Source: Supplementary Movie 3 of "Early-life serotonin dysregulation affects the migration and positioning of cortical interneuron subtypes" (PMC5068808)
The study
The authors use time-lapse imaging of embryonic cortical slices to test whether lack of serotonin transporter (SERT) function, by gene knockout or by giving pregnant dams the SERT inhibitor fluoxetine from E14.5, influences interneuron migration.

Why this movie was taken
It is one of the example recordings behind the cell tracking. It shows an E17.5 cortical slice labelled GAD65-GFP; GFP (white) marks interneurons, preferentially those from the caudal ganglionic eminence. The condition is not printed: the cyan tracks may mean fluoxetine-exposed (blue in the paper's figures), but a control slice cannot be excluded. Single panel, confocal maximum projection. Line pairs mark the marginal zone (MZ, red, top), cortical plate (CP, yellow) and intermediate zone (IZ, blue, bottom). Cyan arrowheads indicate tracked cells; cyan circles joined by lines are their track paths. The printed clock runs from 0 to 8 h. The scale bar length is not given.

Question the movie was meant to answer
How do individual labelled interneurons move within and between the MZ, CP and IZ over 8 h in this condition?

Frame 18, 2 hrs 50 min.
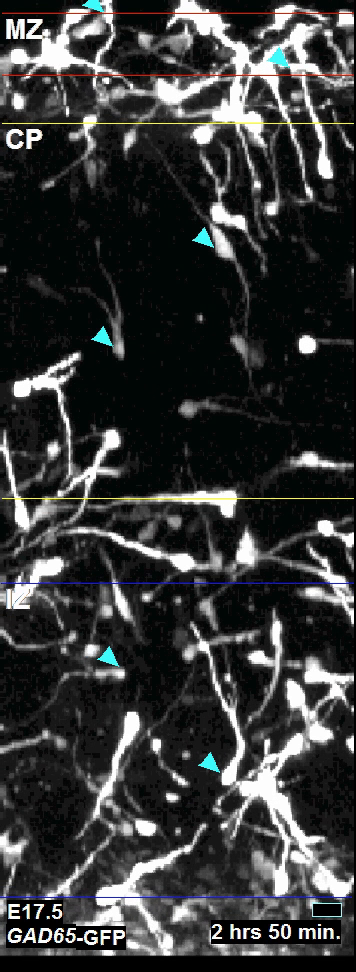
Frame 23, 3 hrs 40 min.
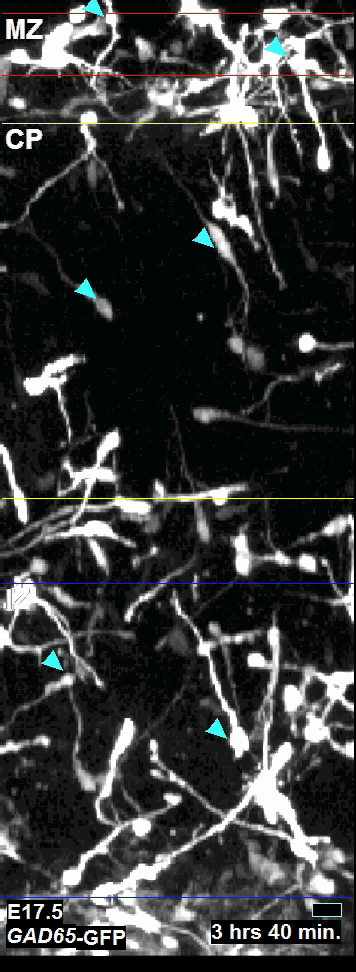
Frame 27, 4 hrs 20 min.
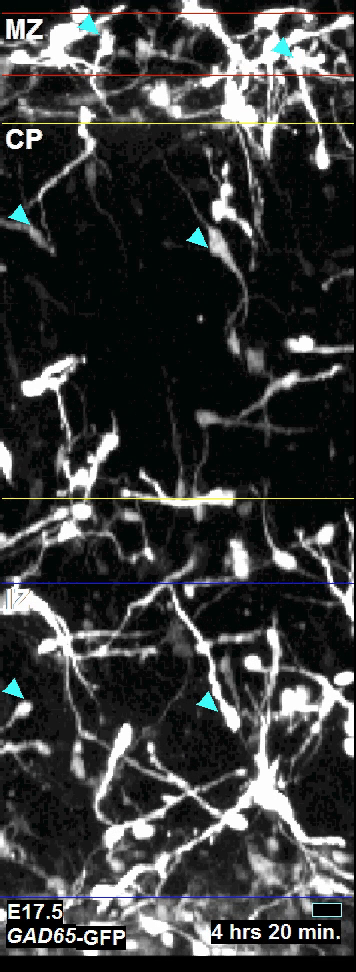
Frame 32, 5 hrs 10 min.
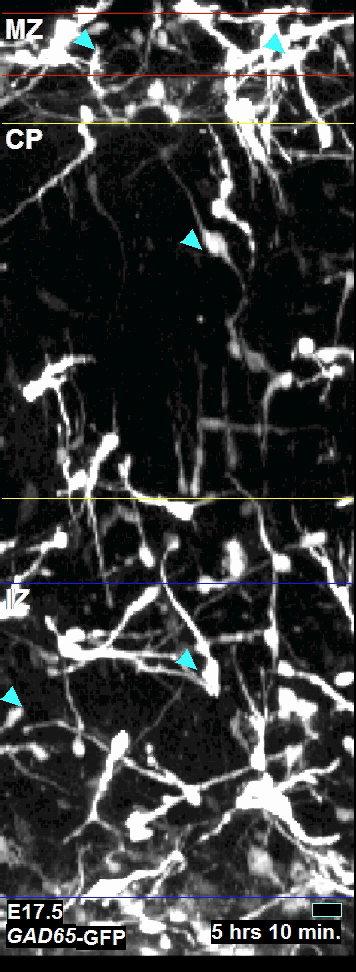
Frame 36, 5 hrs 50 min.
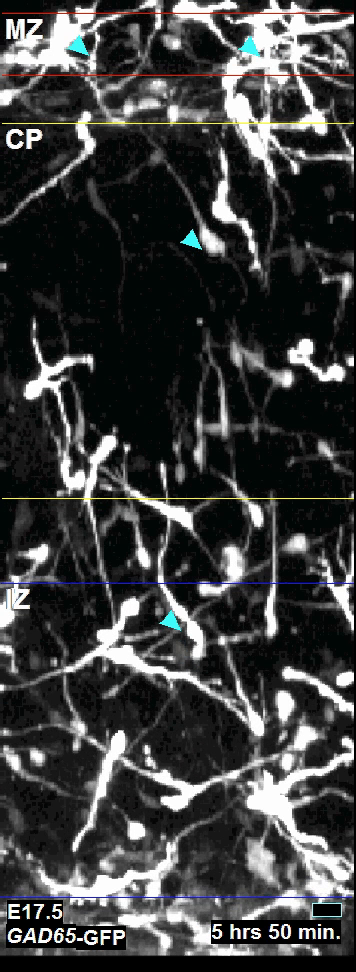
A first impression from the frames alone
A fixed swelling forms where a leading process crosses another process, and the soma later reaches it. Seen: the tracked cell's tip reaches the beaded segment at about 2 h 30 and a bright node appears there. The tip grows on past it, but the node stays in place for about 2.5 h until the soma arrives near 5 h 10. A swelling ahead of the nucleus would be expected to move with the nuclear cycle; this one is tied to a place. At about 5 h 20-5 h 50 a second process, rising from the star-shaped cluster, also shows a bright node on the same segment. A maximum projection does not add intensities across depth, so crossing alone does not readily explain the node. Inference: the node may be an adhesion site, a stalled growth-cone remnant or an organelle store that marks a stopping point.

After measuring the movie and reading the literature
Bright crossing spot is probably another cell's body
In the one case seen, a bright spot that seemed to mark a stopping point on a migrating neuron's leading arm is most likely a second labelled neuron lying over or under it: a separate small body disappears into the spot, and a body is left behind there after the migrating cell has moved on.

The test that would settle this, depth sections or a second label, cannot be run on this movie, so contact and ownership of the node stay unproven. What follows concerns one node on one cell.

The tracked cell in the upper intermediate zone sends its leading process upward across a beaded tangential segment. As the first reader said, a bright node stands at the crossing from 2 h 30 to about 5 h 30, hardly moving, while the tip grows past it. The image does not drift, and the node is over twice as wide as the process.

What it is becomes clearer just before and after that window. The segment is most simply part of a second labelled cell. It already carried a bead at the future crossing, which brightened before the climber's tip arrived (134 to 212 between frames 10 and 15). At its left end lay a compact body, still separate in frames 16-19. At frames 20-21 this body is gone and the node is brighter and wider. The climber's soma then passes, but a bright body remains on the segment, drifts left, dims, and by frame 46 is close to where the first body lay. So the lasting node is probably the second cell seen through, or on top of, the climber in a maximum projection.

Two measurements go against this. The node gained only about half of the signal that the left body lost, and the total fell 18%; clipping could do this, but so could the first body fading from view. And the body left behind is brighter than the one that went in. I lowered my confidence to about 75%. That the body is a soma, and that it moved by the known swelling-then-nucleus cycle, is inference. The node in frames 16-19, while the body was separate, is less certain still.

The stopping-point idea fails for this cell on its own: its soma crosses the node in a 25 px step, stays one interval, and makes its longest late stop beyond it. This is not general: in Movie 4 a soma did stop about 80 min at a crossing, without a node forming there first. Fixed nodes formed ahead of the soma in 0 of 2 crossings followed in Movies 2 and 4. A wider count of swellings at crossings was dropped because the detector found the known node in only 6 of 21 frames. The second node grew over a bead already present.

The source paper reports speed and compartment switching, nothing on such nodes. I rate this as a probable overlap of two cells, of low interest.

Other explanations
(a) Adhesion site or organelle store in the climber marking a stopping point, ~10%. For: position fixed ~3 h; climber thickened only there; the separate body may have faded rather than merged; in Movie 4 one soma does stop ~80 min at a crossing (frames ~20-28). Against: no stop at this node, a body stays behind after the soma passes, and the Movie 4 stop had no node beforehand.
(b) Climber material shed or passed to the second cell, ~8%. For: the remnant is brighter than the body that entered. Against: a body of similar place existed before, and the remnant returns to about that place and brightness by frame 46. Clipping prevents a signal budget.
(c) Plain crossing of two processes without a body, ~7%. Against: node over twice the process width; 0 of 1 earlier crossing of the same segment by a faint radial process made a node (values about 78-120 at x~218, frames 10-14).
(d) Nodes enriched at crossings in general: not testable with my detector. It gave 23, 13 and 15% of swellings near branch points against 32, 26 and 22% of skeleton, but it found the known node in only 6 of 21 frames and placed it at a branch point in 4 of those, so I do not use it.

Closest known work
PMC7642122 (opened, passages) is nearest: MGE interneurons extend a swelling ~13 um ahead of the soma, lasting ~11 min, before the soma moves into it. Same: swelling, then body moves in, which is what the second cell may do. Differs: here the spot precedes the disappearance of the body by ~40-50 min at 10-min sampling, in a cortical slice of GAD65-GFP cells, n = 1. 
PMC5532600 (opened, passages): review of dilation/swelling then nuclear movement; no crossing nodes in passages read. 
PMC3062553 (abstract opening only): adhesion proteins near the soma; relevant to the first reader's idea. 
PMC1950908 (abstract opening only): interneuron-radial glia interaction. 
Left as new: nothing established.

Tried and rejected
Frame drift: none. Brightness comparisons: weak, because background and saturation rise and a static CP cell as control varied too much. Width above and below the node: thickening only at the node, which fits both readings. Swelling enrichment at crossings: dropped, detector failed its positive control, 6 of 21 frames. Signal balance through the merge: only half the lost signal appears in the node, total down 18%; counts against a clean merge. Movie 2 crossing: another body lies near the climber's process in frames 8-10 and moves on, bright spot at frame 13 gone next frame, no fixed node. Movie 4 crossing: no node ahead of the soma and none left after, but the soma itself stops there in frames ~20-28; this counts against 'somas do not stop at crossings' as a general statement, which I do not claim.

